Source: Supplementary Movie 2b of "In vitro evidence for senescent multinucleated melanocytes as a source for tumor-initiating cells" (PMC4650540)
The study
The authors use cultured mouse melanocytes (melan-a line) carrying a doxycycline-inducible melanoma oncogene, N-RAS 61K. Earlier work had shown that this oncogene makes these cells senescent and often multinucleated. They keep the oncogene switched on for weeks and follow what becomes of the cells.

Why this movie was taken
To follow individual cells late in the treatment. N-RAS 61K cells were transiently transfected with a histone 2B-eGFP plasmid, plated on glass coverslips and filmed after 27 days of doxycycline. Green marks the nuclei of cells expressing the plasmid; not every cell need be green. Grey is phase contrast. This is a single merged panel; Movie 2a is described as the GFP channel alone. Pictures were taken every 15 min at 100-fold magnification. The legend states 28 h of filming, but 103 frames at that interval span about 25.5 h, so the exact period covered is unsure. No clock is visible in the two frames checked. Scale bar 50 µm.

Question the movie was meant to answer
What do the labelled cells and their nuclei do over about a day at this late stage of oncogene expression?

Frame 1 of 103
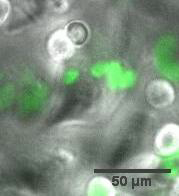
These are pigment-cell-lineage melanocytes held for 27 days under N-RAS 61K, an oncogene that drives growth signalling through pathways such as MAPK. In normal melanocytes such signalling is transient and supports division; sustained, it can trigger senescence, a durable arrest in which cells enlarge and flatten. Earlier work in this line also found many multinucleated cells, which can arise when chromosomes replicate but mitosis or cytokinesis fails. H2B-eGFP is incorporated into chromatin, so it reports how each expressing cell packages and partitions its DNA; the film can test whether these nuclei stay inert, divide, fuse or break down.

At the start, the most strongly labelled chromatin forms a lobed cluster about 30 µm across, with a separate body of roughly 9 µm nearby. This probably belongs to one multinucleated cell, but the cell borders are too faint to exclude close neighbours. The chromatin shows no clear metaphase plate or separating anaphase sets. Other nuclei are dimmer and broad, through lower expression or lying out of focus. Spread cells underlie several rounded, refractile ones, one of them H2B-positive; these could be dividing, loosely attached or dying, and a single frame cannot tell which.

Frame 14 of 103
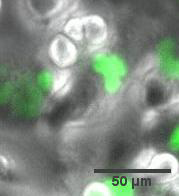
Over these roughly 3.25 h the strongly labelled nuclear cluster is reshuffled but does not divide. Its lobes stay together while the long side arm draws in and the group goes from about 30 by 19 µm to 23 by 27 µm, mostly in the first 1.5 h. The chromatin shows no metaphase plate, separating sets or fragmentation, so this looks like interphase nuclei being repositioned, probably by microtubule motors and actomyosin as the cell changes shape.

The small H2B-positive body moves about 17 µm away from the cluster, and a refractile fold, perhaps a cell edge, appears between them. This weakens my earlier suggestion that one cell holds both, though a stretched shared cytoplasm remains possible.

The large unlabelled rounded cell near it stays round throughout, longer than a typical mitosis, which favours weak attachment or a prolonged arrest. Two unequal round cells replace its ringed neighbour within 30 min; division, or cells drifting in, could explain that.

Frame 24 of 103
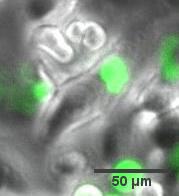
The large labelled nuclear cluster keeps compacting without dividing: over about 2.5 h its side lobe is drawn into the main mass, and it narrows from about 23 to 19 µm while staying near 27 µm long. The nuclei are probably being packed together by cytoskeletal forces. The saturated H2B signal cannot distinguish overlap from true fusion, but no metaphase plate, separating sets or fragments appear. A smooth, round H2B-positive nucleus moving in from below also looks like interphase.

The small H2B body ends another 7 µm or so from the cluster, beyond a sharpening cell border, further favouring separate cells.

The large unlabelled cell is not simply arrested in mitosis, as I had allowed: it bends, rounds up again, then stretches without cleaving. Such reversible reshaping suggests active cortical actomyosin in a loosely attached, living cell. The two unequal round cells beside it stay paired and do not spread, leaving their origin open.

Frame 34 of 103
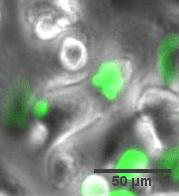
The labelled nuclear cluster is still being remodelled without dividing. Its compaction partly reverses: a side lobe pushes out again by about 1.75 h and persists, widening the cluster from about 19 to 22 µm while its length stays near 27 µm. This reversibility suggests deformable interphase nuclei or lobes shifted by the cytoskeleton, and gives no support to progressive fusion. The chromatin neither separates into sets nor fragments.

The small H2B body travels about 11 µm along the neighbouring cell border but stays roughly 49 µm from the cluster. The refractile edge beside it has drawn into a compact knob, probably a retracting cell margin. The smooth nucleus below has moved further into view and become oblong, still interphase-like.

The stretched unlabelled cell rounds up within 30 min without cleaving, as expected for weak adhesion and cortical tension. Its paired neighbours then shift away and end with ragged, irregular outlines; blebbing, overlap or early death could explain this, and without H2B their nuclei cannot decide it.

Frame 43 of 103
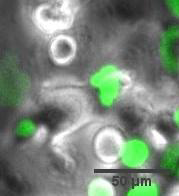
The labelled nuclear cluster still does not divide. Over about 2.25 h it stays near 27 µm long while the clefts between its lobes deepen, separating a side lobe and a lower lobe more clearly. This fits several nuclei, or one highly lobed nucleus, being rearranged by the cytoskeleton, and argues further against progressive fusion. The small H2B body moves about 16 µm, ending some 58 µm from the cluster, as expected for a separate cell.

The smooth H2B nucleus below changes from oblong to nearly round, about 17 µm across, without condensed chromosomes or separating sets; lower spreading tension may explain this. Beside it, an arched outline becomes a refractile round cell within about an hour, then stays round. Its lack of H2B argues against a new sister; it probably rounded up locally or drifted into focus.

The ragged upper pair regains smooth outlines before becoming irregular again, so reversible blebbing or overlap now seems likelier than the early death I suggested.

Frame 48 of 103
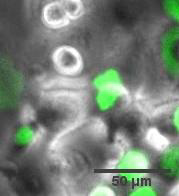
An unlabelled cell beside the smooth H2B nucleus probably divides. It stays round for the first 15 min, then within the next 15 min two smaller bodies, each roughly 10 µm across, take its place. The upper one flattens first, while the lower re-rounds briefly; by 1.25 h neither remains as a distinct round cell, and spread, ruffled margins occupy the site. Rounding, abrupt splitting and re-spreading fit mitosis, with an actomyosin ring cleaving the cell and its daughters re-adhering. This corrects my earlier reading of simple rounding or drift into focus. Without H2B, chromosome segregation is unseen, and violent blebbing or collapse is not excluded. If it is division, not every cell is arrested at day 27.

The labelled cells show no such event. The lobed cluster draws in its side lobe, narrowing from about 19 to 18 µm at unchanged length, and its neighbouring nucleus shifts about 8 µm without condensing. The ringed cell above stretches, then rounds up uncleaved, again showing that rounding alone does not mean mitosis.

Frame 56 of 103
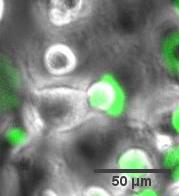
The labelled cluster now releases, or uncovers, one small nucleus, whose cell then rounds up and seems to enter mitosis. The cluster stays compact for 30 min; by 45 min a rounded nucleus about 10 µm across lies beside an arched remainder, and in the matching H2B-only film a dim cleft persists between them to 1.5 h. By 1.75 h a refractile outline forms round it, and by 2 h it is a sphere about 18 µm across, still pressed against the remaining chromatin. Its H2B changes from smooth to granular, as condensing chromosomes would look.

No labelled nucleus approaches through the surrounding field beforehand, so this one came from within the cluster or from a cell already lying over it. One reading is that a multinucleated cell is packaging one nucleus into its own contracting cytoplasm, a budding-like separation without mitosis of the whole cluster. With borders unseen, two overlapping labelled cells remain possible.

The smooth H2B nucleus below is also entering mitosis: its outline turns ragged by 1.5 h, its cell rounds up, and its chromatin narrows to a bar roughly twice as long as wide, probably a metaphase plate seen on edge. The unlabelled ringed cell stays round without cleaving.

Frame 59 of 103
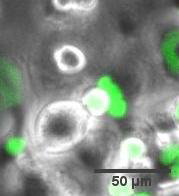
The labelled cell below the cluster divides, clear evidence that an H2B-positive cell is not arrested. Its chromatin holds as a narrow bar for the first 15 min; in the next 15 min it becomes two opposed caps with an H2B-poor gap between them inside an elongated outline, and by 45 min the two bodies lie about 28 µm apart, the upper in a small round cell. This is a spindle pulling sister chromosomes apart, less than an hour after the cell became round and refractile, though cytokinesis is not resolved.

The cluster's rounded partner has not segregated yet. In the matching H2B-only film its chromatin stays granular and ragged-edged while the cluster's remains smooth, which fits chromosomes condensed in prometaphase. It shifts about 5 µm but keeps touching the cluster, so budding versus a neighbouring cell stays open. The lobed cluster itself shows no sign of mitosis.

The large unlabelled cell beside them contracts from an angular, stretched shape into a sphere about 32 µm across, through lost adhesion and cortical tension or mitotic entry.

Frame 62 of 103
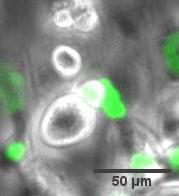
The upper daughter of the labelled division is probably leaving mitosis: over 45 min its chromatin grows from about 94 to 112 µm² in projected area and becomes two-lobed, about 16 µm long, while its cell loses the bright refractile rim, mostly by 30 min. Early nuclear reassembly, with cortical relaxation and re-adhesion, would explain this. The lower daughter slips out of view, so its fate and completed cytokinesis remain unseen.

The cluster's rounded partner slides about 6 µm along the lobed chromatin, fastest in the last 15 min, while the cluster hardly moves. In the matching H2B-only film its chromatin is now a granular ring with a paler middle, as when condensed chromosomes gather round a forming spindle in prometaphase; no sets have separated. The smooth cluster and its granular partner are therefore in different cell-cycle states, which favours two cell bodies without revealing their origin.

The large unlabelled cell stays rounded, becoming smoothly oval without cleaving. The paired cells above turn ragged and granular, mainly in the last 15 min; this could be another reversible blebbing episode or the start of death.

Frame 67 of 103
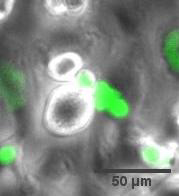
The cluster's small partner now appears to separate its chromosomes. By 30 min its granular chromatin has packed into one compact mass about 10 µm across, with a refractile gap from the cluster. At 45 min the matching H2B-only film shows two compact sets about 8 µm apart inside an elongated refractile outline, probably anaphase. This comes about 2.5 h after the cell rounded up, against less than 1 h in the labelled neighbour, so its mitosis is slow. By 1 h one compact mass is seen again. It carries about as much H2B signal as the nucleus before mitosis, so both sets probably lie one above the other in a turning cell, although failed separation is not excluded. Cleavage and any cytoplasmic bridge to the cluster are unresolved.

The partner thus behaves as a cell of its own, while the cluster stays smooth and lobed. Whether the partner was born from the cluster remains open.

The labelled division's upper daughter becomes refractile again, although its nucleus keeps enlarging and stretches into a two-lobed body about 19 µm long; nuclear recovery goes on while re-spreading stalls.

The large unlabelled cell has stayed round for about 2 h without cleaving, which favours poor adhesion or prolonged arrest over normal mitosis. The upper pair regains smoother outlines, supporting reversible blebbing over death.

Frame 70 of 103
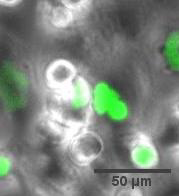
The large unlabelled cell abruptly loses its rounded form after more than 2 h. It is still a smooth sphere at 15 min, loses most of its refractile rim by 30 min, and by 45 min is an irregular remnant beside a thin-rimmed round body about 20 µm across. The abrupt change could be delayed division, a giant bleb forming where the membrane detaches from the actomyosin cortex, or collapse with swelling as the cell dies. The unequal, poorly refractile products favour blebbing or damage, but its DNA is unseen, so division, which I had rated unlikely, is possible again.

Beside it, the cluster's dividing partner elongates, and its two chromatin sets come apart in view again: one compact mass becomes, by 45 min, a small bright body and a dimmer, broader one, end to end over about 17 µm in the matching H2B-only film. Sister sets sliding out of overlap and decondensing after anaphase would look like this. A narrow gap from the almost unchanged cluster returns by the end, supporting separate bodies.

The labelled division's upper daughter becomes smoothly round only in the last 15 min, as its two-lobed nucleus draws into one compact body about 14 by 12 µm, so it has still not stably spread.

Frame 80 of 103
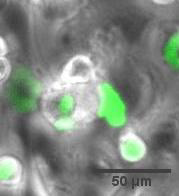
The cluster's partner now shows two sister nuclei leaving mitosis. In the matching H2B-only film its chromatin is already a dimmer pair of bodies within 15 min, fully parted by 1.75 h, and by 2.5 h two nuclei about 9 by 6–7 µm lie some 13 µm apart. Their H2B signals differ by only about 2%, and together they roughly match the single nucleus that first appeared beside the cluster, as equal chromosome partition predicts. One outline about 40 µm wide seems to surround both, suggesting a binucleated cell, cell-in-cell enclosure or simple overlap with the large unlabelled cell, so cytokinesis is undecided.

That cell's thin-rimmed product rejoins the main mass within 45 min to 1.25 h. This weakens completed division and favours a retracted bleb or regressed cleavage; the later loss of refractility could be spreading or damage.

The lobed cluster is squeezed into a smoother wedge, still about 28 µm long, without segregating. The labelled division's upper daughter stays rounded with one nucleus, over 5 h after separation, so re-adhesion remains poor. At the field's edge another rounded H2B-positive cell enters; by the last 30 min its chromatin is compact and ragged-edged, probably in prometaphase.

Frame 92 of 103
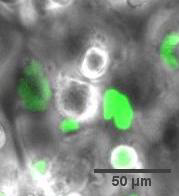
The two sister nuclei of the cluster's partner move well apart. Both slide across the large unlabelled cell's rim in the first hour, part clearly by 1.5 h, and go from about 13 to 33 µm apart by 3 h, fastest between about 1.5 and 2.5 h. The unlabelled cell remains behind, round and H2B-negative, so the outline I thought might enclose both was probably its own overlapping body, although release from a cell-in-cell state is possible. Their H2B signals stay within a few per cent of each other. This slow separation, hours after chromosome segregation, looks like two daughter cells crawling apart and weakens a failed cytokinesis, though one stretched binucleated cell is not excluded because no border or cleavage is resolved.

At the field's edge, the rounded H2B-positive cell divides: within 15 min its ragged chromatin becomes two compact sets about 15 µm apart, as in anaphase. Both daughters later leave view.

The lobed cluster regains a deep cleft without segregating, as expected for elastic nuclei relieved of squeezing. The earlier labelled division's upper daughter stays rounded with one nucleus, over 8 h after separation.

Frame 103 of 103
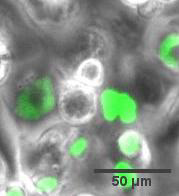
The two sister nuclei stop separating: both shift about 11–15 µm the same way and remain about 32 µm apart. One is oval and turns steadily without condensing, as in interphase, and their H2B signals rise together while staying similar. Parallel movement fits two daughters carried or crawling alongside each other, but also one stretched binucleated cell, so completed cytokinesis stays unproven. Between them, a granular, arched margin sharpens mainly in the last hour, probably membrane ruffling by a spreading cell; in other cells, active RAS promotes ruffling through PI3K and Rac.

The lobed cluster reshapes into two side-by-side lobes about 23 µm across, still joined and unsegregated. The labelled division's upper daughter loses most of its refractile rim in the last 30 min, perhaps delayed spreading, though its nucleus stays about 14 by 12 µm and such loosening reversed before. The body entering below it could be its sister, but continuity is lost.

So the film supports mixed behaviour at day 27: small labelled cells divide, including one that emerged against the multinucleated cluster, while the cluster itself stays dynamic without mitosis. Birth of that cell by budding is plausible but rests on borders the film does not resolve.

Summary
Sustained N-RAS signalling can arrest melanocytes in senescence, and failed mitosis or cytokinesis can leave them multinucleated. H2B-eGFP follows their chromatin. Over about 25.5 h at day 27, the population was neither inert nor uniform. One large lobed nuclear cluster, probably a multinucleated cell, compacted and reopened without a mitotic figure, presumably moved by cytoskeletal forces. At about 12.5 h a nucleus some 10 µm across appeared apart from the rest of the cluster, and from 13.5 h its cell rounded up. Its chromatin became granular by 13.75 h, and at 16 h lay as two compact sets, probably anaphase. Two nuclei of nearly equal H2B signal then parted, about 13 µm apart at 19.75 h and 33 µm at 22.75 h, while the lobed cluster persisted to the end.

Elsewhere, an unlabelled cell probably divided near 11 h. A labelled cell formed a plate and split its chromatin at about 14.25 h, and another did so at about 20 h. Several unlabelled cells rounded and reshaped reversibly without clear division, so rounding alone was a poor sign of mitosis.

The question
The movie answers most of it. Some H2B-positive cells divide: frames 56–59 and 80–81 show segregation directly. The cell beside the cluster divides too (frames 56–80), most clearly in the matching H2B-only film: condensed chromatin, two sets, then two equal nuclei that together hold about the signal of the original one. The large cluster survives without visible mitosis or fragmentation throughout. The authors' legend states that cells budding from multinucleated cells can divide, and frames 48–92 are compatible with that, so multinucleation need not be a dead end. A companion day-16 film with a membrane marker shows a small nucleus pinching off a ring-like group by a thin chromatin thread, so budding of this kind occurs in the system. In the present field the nucleus emerges from the cluster's outline and no labelled cell is seen approaching, but a cell lying over the cluster cannot be excluded. Cytokinesis is unresolved, senescence is not measured, and one field without a control gives no frequencies.

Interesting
First, dim, broad nuclei have H2B-poor centres: one at the field edge looks crescent-like or ring-like from start to end, and another becomes ring-like over the last third. In the day-16 film, multinucleated cells carry several nuclei in a rosette, which favours that arrangement over a single ring-shaped nucleus. Confidence is moderate because of focus. Confocal stacks with lamin and centrosome markers would test this.

Second, the cell beside the cluster takes about 2.5 h from rounding to chromosome separation, against less than 1 h in the labelled neighbour. In H-RasV12 fibroblasts, RAS prolongs mitosis and promotes slippage into multinucleated cells [PMC4562906], so this cell may be under mitotic stress yet still segregate. Confidence is low to moderate from one cell. Spindle and checkpoint reporters would test it.

Third, the labelled division's upper daughter stays largely rounded for about 11 h after separation, loosening only briefly. Weak integrin adhesion or persistent contractility could explain this, and might favour detachment. Confidence is moderate. Paxillin imaging and ROCK inhibition, with uninduced controls, would test it.

Fourth, the large unlabelled cell stays spherical for over 2 h, then sheds and probably reabsorbs a thin-rimmed body (frames 59–80). This could be giant blebbing or regressed cytokinesis. Confidence is low. Membrane and myosin reporters with a live DNA dye would distinguish them.

